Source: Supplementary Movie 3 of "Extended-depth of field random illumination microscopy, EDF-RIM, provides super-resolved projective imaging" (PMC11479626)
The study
The authors build a fluorescence microscope that combines random speckled illumination (RIM) with detection over an extended depth of field (EDF), so that a thickness of sample is collected in one projected image. They test it on cells and tissues.

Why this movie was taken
It is a live example of the version that extends the depth with a stair-step phase mask (axial extent about 1.6 µm) instead of a focal sweep. It shows the basal surface of follicle cells in a Drosophila egg chamber (stage 9 to 10A), dissected, kept in culture medium and slightly flattened on the coverslip. There is one greyscale panel; brightness reports tagged Myosin-II. The movie caption says Myosin-II:GFP, whereas the methods describe Myosin-II regulatory light chain tagged with Cherry (sqh:Cherry), so the tag is unsure. No treatment is mentioned. Each frame is computed from many speckled images (typically 100–200). The printed clock runs from 00:00 to 12:00 over 37 frames, probably min:s, so about 20 s per frame. Scale bar 5 µm.

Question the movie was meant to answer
How is Myosin-II arranged at the basal surface of these cells, and does its arrangement change over time?

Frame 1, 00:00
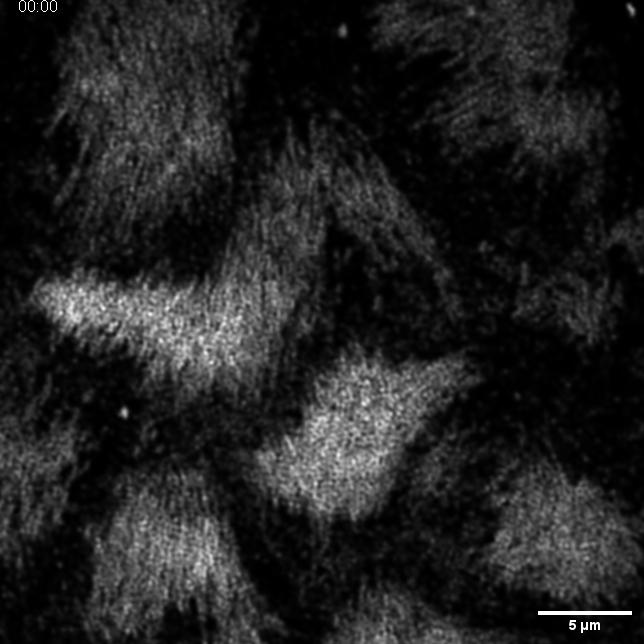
The follicle cells form a one-layer epithelium around the germline, and we are looking at their basal face, which rests on the basement membrane. There, Myosin-II assembles into bipolar minifilaments that pull on parallel actin bundles anchored to the matrix. In other studies of stages 9 to 10, these bundles run around the egg chamber's circumference and basal myosin rises and falls out of step between cells (PMC7961075); a model of this tissue puts the period at 6–8 minutes (PMC4759631). Rho1 is needed, but its activity at the junctions stays constant while ROCK and then myosin phosphatase rise and fall (PMC5865161). The pulses squeeze the chamber's girth and help it elongate. Twelve minutes should catch about one or two cycles.

At the start, myosin is concentrated in separate fields, mostly about 8–13 µm across, made of fine, beaded streaks with frayed edges. The beads are probably minifilaments or small clusters along actin bundles, though actin is unlabelled. Streaks are nearly parallel within most fields and share a rough direction across much of the tissue, but those of the upper-right cell run strongly across it. Two central fields are rich in myosin, while those toward the right are sparser, so cells already differ in basal contractile load, as expected if they cycle asynchronously. Lasting differences between cells would look the same in one frame. The dark gaps are myosin-poor basal cortex, but without a membrane marker I cannot place every cell border.

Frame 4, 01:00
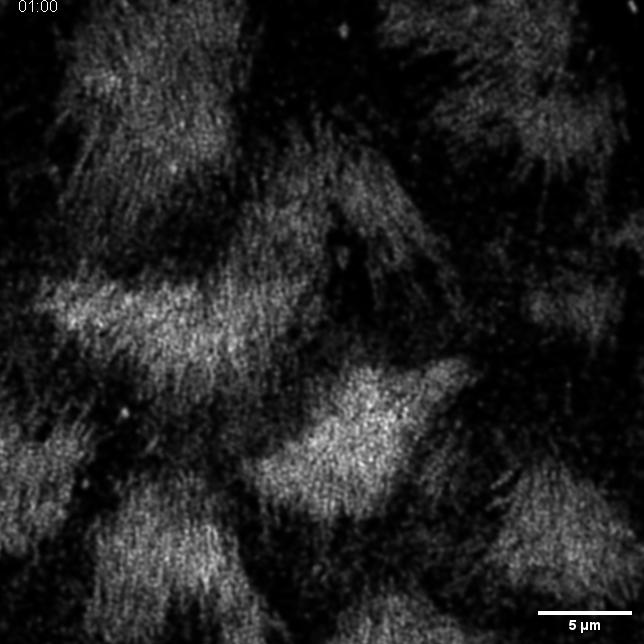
Neighbouring cells are now changing their basal myosin in different directions, the first support here for independent cycling. The myosin-rich field left of centre loses signal step by step over the minute, by about a quarter at its far left end, while the field keeps roughly its shape. The cell at the left edge gains almost half as much again, and its streaks become denser. The movie's overall brightness is held constant, so gains and losses are relative to the rest of the tissue; still, the ratio between these two regions doubles, which bleaching or a focus shift common to the whole field would not produce.

The central field stays rich, although its upper-left margin thins a little, so the two strongest cells of the first frame are no longer in step. Probably phosphatase outweighs ROCK on the regulatory light chain in the losing cell, with the opposite balance in the gaining one. Minifilaments may be leaving actin bundles that stay in place, or the bundles may thin with them: other studies disagree on whether basal actin holds nearly steady or pulses with myosin (PMC4759631). Individual beads rearrange too much between frames to follow. One minute shows a fall and a rise, not yet a cycle.

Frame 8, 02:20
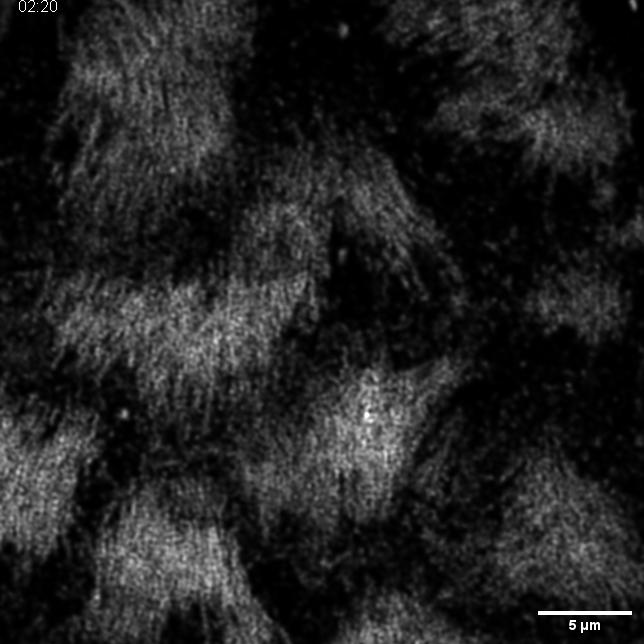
The central cell has now begun to lose basal myosin, following its neighbour left of centre, and the loss is uneven within the cell. Its lower-left lobe and lower margin lose about a quarter and the once sharp edge there softens, while the core loses much less and gains a small, intense cluster by 02:00. Minifilament turnover therefore differs between parts of one cell. In other work ROCK, and then myosin, spreads inward from the junctions in each cycle (PMC5865161), which would make some regions lead others; uneven load on the bundles could do the same. ROCK is not labelled here.

The left-edge cell goes on rising strongly: its core gains almost half as much again over this interval and is now about twice as rich as at the start. The cell left of centre stops falling at about 02:00, with its far left end at little more than half its first level. Below them, another cell thins at its upper margin but strengthens a middle band, a second case of regional change. No cell has yet completed a fall and recovery.

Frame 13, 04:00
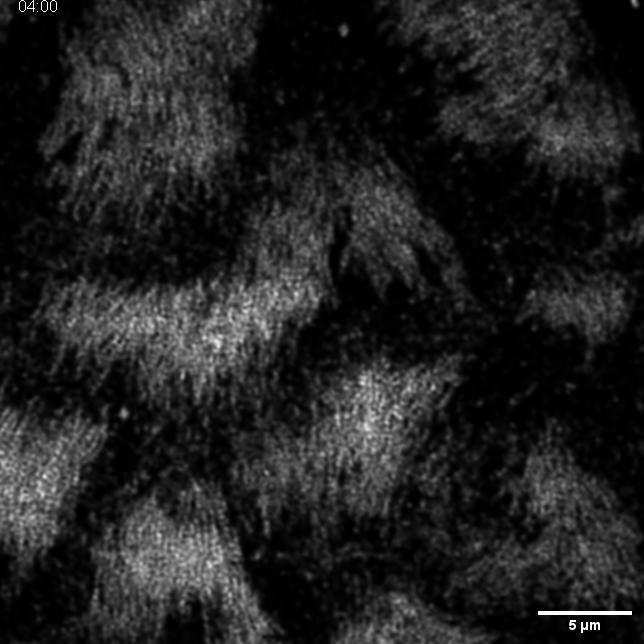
The cell left of centre has stopped losing myosin overall and is rebuilding it in part of its basal cortex. From about 02:20 its right part gains steadily and regains nearly its first level by 04:00, with a bright patch there, while the far left end barely recovers. This is the first fall followed by recovery, though only regional. New minifilament assembly under renewed ROCK activity is probable, but contraction gathering existing myosin into the band could contribute.

The left-edge cell peaks at about 03:20–03:40, with more than twice its starting myosin in the core. The lower-right cell does the opposite: its main field has lost about a third since the start and is at its lowest by 04:00, so these two cells are close to antiphase.

The central cell's lower-left lobe stops falling near 03:00 and stays poor, while its upper-right arm, which had also emptied by 03:00, starts to refill. Intense clusters in its core come and go. Above it, a sparser cell extends myosin as separate, finger-like streaks into a formerly poor area, probably by loading minifilaments onto actin bundles already there, although bundle growth is possible.

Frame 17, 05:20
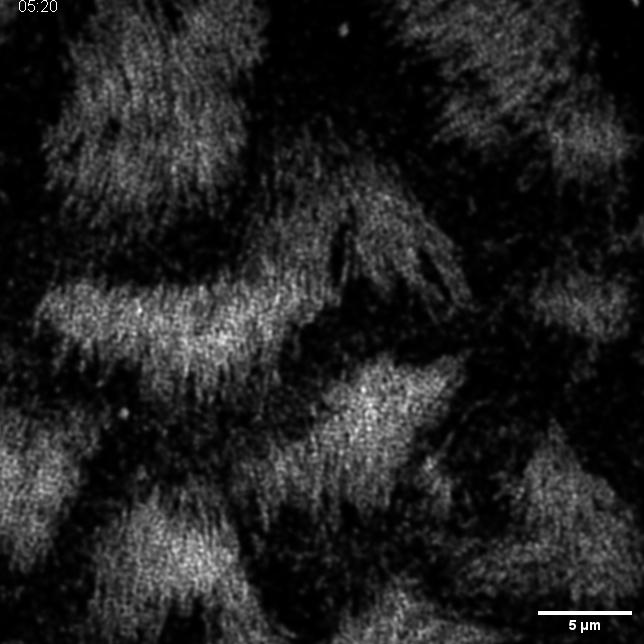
The left-edge cell has switched from gaining basal myosin to losing it, while the cell left of centre extends its recovery. The left-edge cell peaked near 03:40 and now dims progressively, most clearly along its upper margin and the corner facing the other cells, where streaks break into sparse beads. This is a rise and partial fall within about five minutes, probably minifilament disassembly as phosphatase overtakes ROCK.

The cell left of centre refills its far left end, the region that emptied first, so the same patch of cortex has now fallen and partly recovered. It gains relative to the middle of its own band, which bleaching cannot explain. The bright patch farther right softens after about 04:40, leaving myosin spread more evenly along the band.

The central cell keeps refilling its upper-right arm, which has regained most of what it lost by 03:00, and the lower-right cell begins to rise from its low. Beside the central cell, a small cluster of streaks appears by 05:00–05:20 in cortex that was myosin-poor, probably a local start of assembly, though its owner cell is unclear.

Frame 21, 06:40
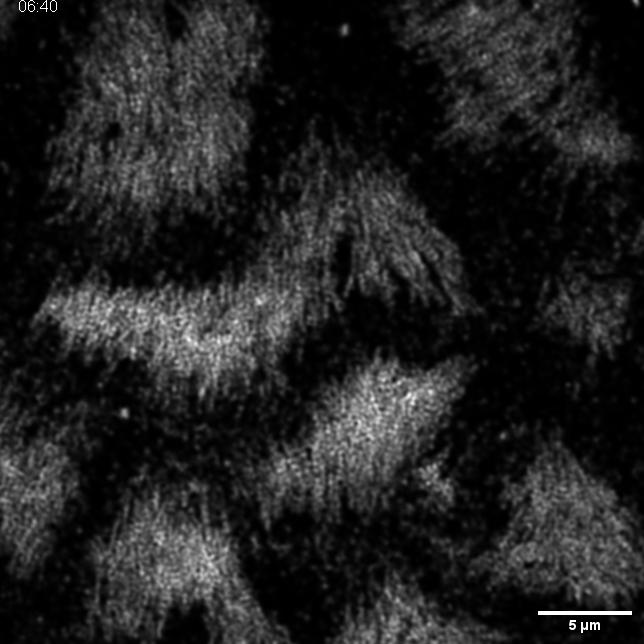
The left-edge cell keeps shedding basal myosin, extending the fall that began near 03:40. Its upper part is now mostly sparse streaks, at about half its peak, while a weakened core persists with its streak direction unchanged. The direction of the array therefore outlasts a large loss of motor, whether the bundles stay whole or thin too. The cell left of centre stays rich, including its refilled far left end, so its recovery has lasted more than a minute.

The central cell is recovering on both sides: its core and upper-right arm strengthen, and a small dense patch is clear by 06:20–06:40 in the lower-left lobe that had faded by 02:20. The small cluster beside it persists without spreading, so this assembly has not become a cell-wide rise.

The lower-right cell is rebuilding basal myosin from its low near 04:00. Its main field gains about a quarter over this interval and becomes more evenly filled, while the faint extension toward the central cell recedes. New assembly is the simplest reading; contraction gathering myosin from the extension could add to it, but actin and membrane are unlabelled.

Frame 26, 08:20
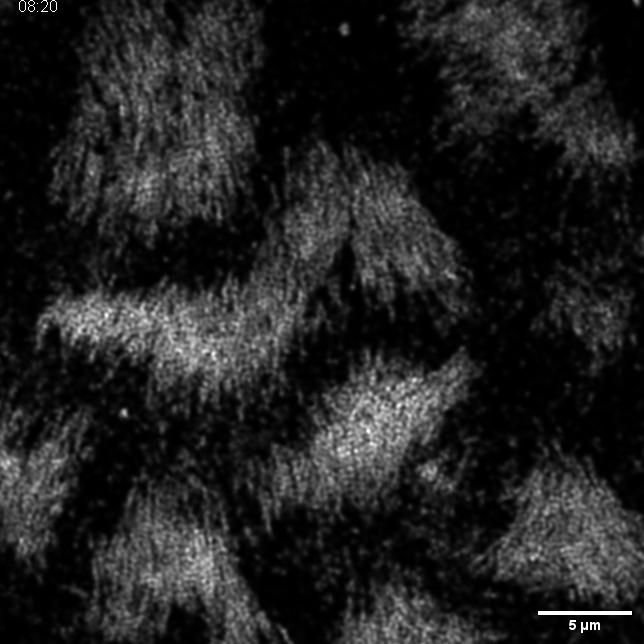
The left-edge cell turns from losing basal myosin to regaining it, while other cells mainly redistribute theirs. Its core reaches its lowest level at about 07:20, near three-fifths of its peak, and then rises, with more distinct streaks in the upper part, so a new round of assembly has probably begun. The lower-right cell is meanwhile reaching its richest state, well above its low near 04:00, so the two are still close to antiphase.

In the sparser area above the central cell, the left lobe gains myosin and forms a compact patch by 08:20. The right lobe fills between its separate fingers, so its lower edge looks less split. Minifilaments are probably loading onto neighbouring bundles. The slit between the lobes shortens to a narrow seam where streak direction changes. It could be a cell border, so the "sparser cell" of earlier notes may be two cells.

The band left of centre stays rich, but its right part thins, so its recovery is not uniform. The central cell keeps a dense core and holds its partial recovery in the lower-left lobe, although the compact patch there spreads out; the small cluster beside it shrinks. The upper-left cell becomes more openly streaked, with myosin-poor gaps between its bundles.

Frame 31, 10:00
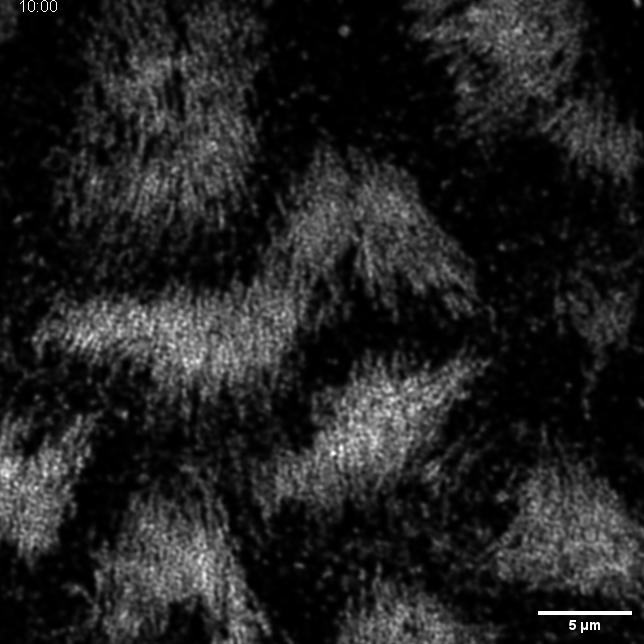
The left-edge cell is reloading its basal myosin, so the same cortex has now gone through a rise, a fall and a second rise. The gain that began after about 07:20 continues, and by 10:00 the core is almost as rich as at its peak near 03:40, while its upper end stays split into separate fingers. Its two low points, one at or before the start and one near 07:20, are at least seven minutes apart, compatible with the 6–8 minute period modelled for this tissue (PMC4759631). Streak direction returns unchanged, so new minifilaments follow an axis the cell kept, probably as ROCK activity recovers.

Left of centre, the band's far left end dims gently while its right part begins to refill after about 08:40, so the peak of myosin shifts within the band instead of the whole band falling.

The upper-left cell thins along its left margin and becomes patchier, and a narrow myosin-free slit opens in its middle from about 09:00. It is out of step with the left-edge cell. The central cell keeps a rich core, but its lower fringe recedes, leaving a narrower band. The small cluster beside it loosens into sparse streaks, so that local assembly never grew into a cell-wide rise.

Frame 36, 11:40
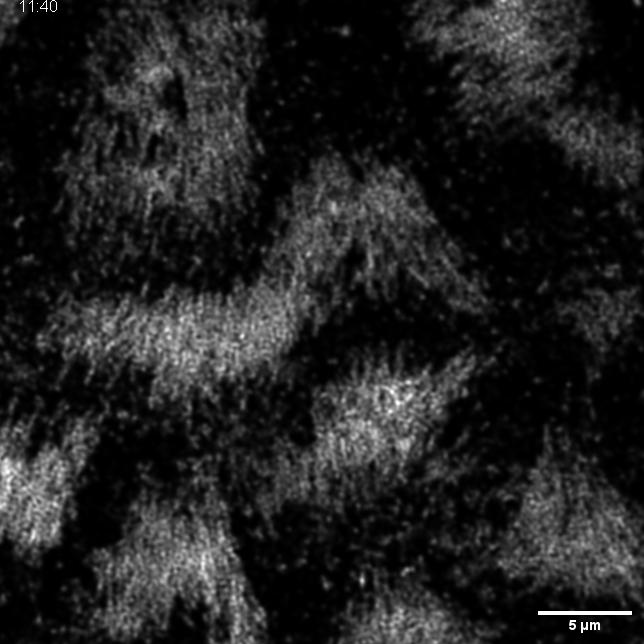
The central cell is shifting its basal myosin toward one side rather than falling evenly. Its lower-left lobe, which had held a partial recovery, fades steadily from about 10:20, the second loss there, while the upper core stays dense and gathers a small, intense cluster by 11:20–11:40. The loose streaks beside this cell fade too. Such unequal changes within one cell again point to local differences in minifilament assembly, although contraction could also draw existing myosin into the core.

The left-edge cell is still gaining, more than four minutes into its second rise, and its core is now richer than at its first peak. In the band left of centre, the far left end keeps dimming, so this patch has fallen, recovered and begun falling again. The right part climbs back nearly to its starting level; its low points near 01:40 and 08:40 lie about seven minutes apart. The lower-right cell slowly declines from its peak, and the upper-right cell gains in its upper part.

The upper-left cell keeps small myosin-free holes in its middle, clearest from 10:40, with streaks running beside them. They may be gaps between bundles or something pressing on the cortex; neither can be told without actin or membrane labels.

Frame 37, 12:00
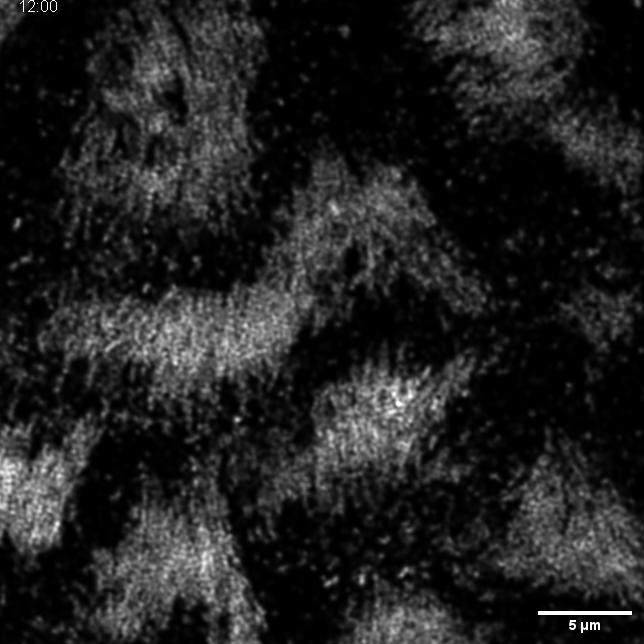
The follicle cells keep their trends over these last 20 seconds, and no new phase starts. The band left of centre thins a little more at its far left end, where the streaks separate into sparse beads, while its middle and right stay dense. The central cell holds its intense upper cluster over a faint lower-left lobe, and the left-edge cell remains rich and has not yet peaked. The upper-left cell still has its myosin-free holes, so whatever excludes myosin there outlasts the bead-by-bead rearrangement around it.

Over twelve minutes, most fields have kept their streak direction while the amount of myosin changed cell by cell, and often region by region. That fits cycles of minifilament assembly and loss on an array with a stable axis, probably under ROCK and myosin phosphatase; whether the actin bundles persist or pulse too cannot be seen. The left-edge cell showed a rise, a fall and a second rise, and the right part of the band left of centre fell and rose twice, each with low points about seven minutes or more apart. The lower-right cell made one fall, rise and partial fall, nearly opposite to the left-edge cell. The movie therefore supports asynchronous pulsing, but too few cycles are complete to establish a regular period. Nor can it show how much each pulse contracts the cell, because membranes are unlabelled.

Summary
The follicle cells carry contractile myosin on their basal face, probably as minifilaments on parallel actin bundles. In other studies this basal myosin pulses out of step between cells, driven by alternating ROCK and myosin phosphatase downstream of steady junctional Rho1 (PMC5865161), squeezing the egg chamber's girth so that it elongates.

Here myosin stays in fields of mostly parallel streaks for twelve minutes while its amount changes from place to place. The left-edge cell rises to a peak near 03:40, falls until about 07:20 and is still rising at 12:00. The lower-right cell runs nearly opposite, lowest at 04:00 and richest near 08:20. The band left of centre falls until about 02:00; its right part recovers by 04:00–05:00, dips near 08:40 and rises again, while its far left end refills by 08:00 and then fades. The central cell keeps a rich core while its lower-left lobe fades by 03:00, partly recovers until about 10:00 and fades again. Streak direction mostly survives these changes, so the array keeps its axis, but bundles that persist and bundles that pulse with myosin would look alike. Contraction may also gather myosin locally.

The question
The movie answers partly. It shows the arrangement clearly: myosin forms fine, beaded, mostly parallel streaks within separate fields, with myosin-poor cortex between them (00:00 and throughout). It also shows change over time. Between 00:00 and 02:20 the left-edge cell gains myosin while the cell left of centre loses it; between 04:00 and 06:40 both reverse, and at 10:00–12:00 the left-edge cell is rich again. Overall brightness is held constant in every frame, so these are gains and losses relative to the rest of the tissue; changes in the ratio between regions, and their reversals, still cannot come from bleaching alone. Low points in the left-edge cell and in the right part of the band are about seven minutes or more apart, compatible with a modelled 6–8 minute period (PMC4759631), but too few cycles are complete to establish a regular period. Force and cell-shape change cannot be read, because actin and membranes are unlabelled.

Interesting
First, myosin changes by region within a cell. The central cell's lower-left lobe fades while its core stays rich (02:20, 12:00), and the two ends of the band left of centre are out of step. In other work ROCK and then myosin spread inward from the junctions (PMC5865161), which could produce such delays. I am fairly sure of the pattern, not the cause. Imaging ROCK with myosin and a membrane marker would test whether each regional change follows a ROCK wave.

Second, the upper-left cell has myosin-free holes. Narrow slits lie near its left margin from the first minutes, and new holes open in its middle from about 09:00 and last to 12:00. They could be separating bundles, protruding organelles or damage from flattening. I am sure they appear, unsure what they are. Actin and membrane labels, and unflattened chambers, would help.

Third, the small field at the right edge pulses once at a low level: it rises by nearly half and roughly doubles in area by about 04:20, then returns to its starting level by 10:00 without matching the left-edge cell's second rise. Some cells may pulse weakly or more slowly; poor focus or partial contact there could also explain the low level. Confidence in the pulse is fair, in its cause low. Hour-long imaging of many cells, with focal stacks and a basal membrane marker, would distinguish these.

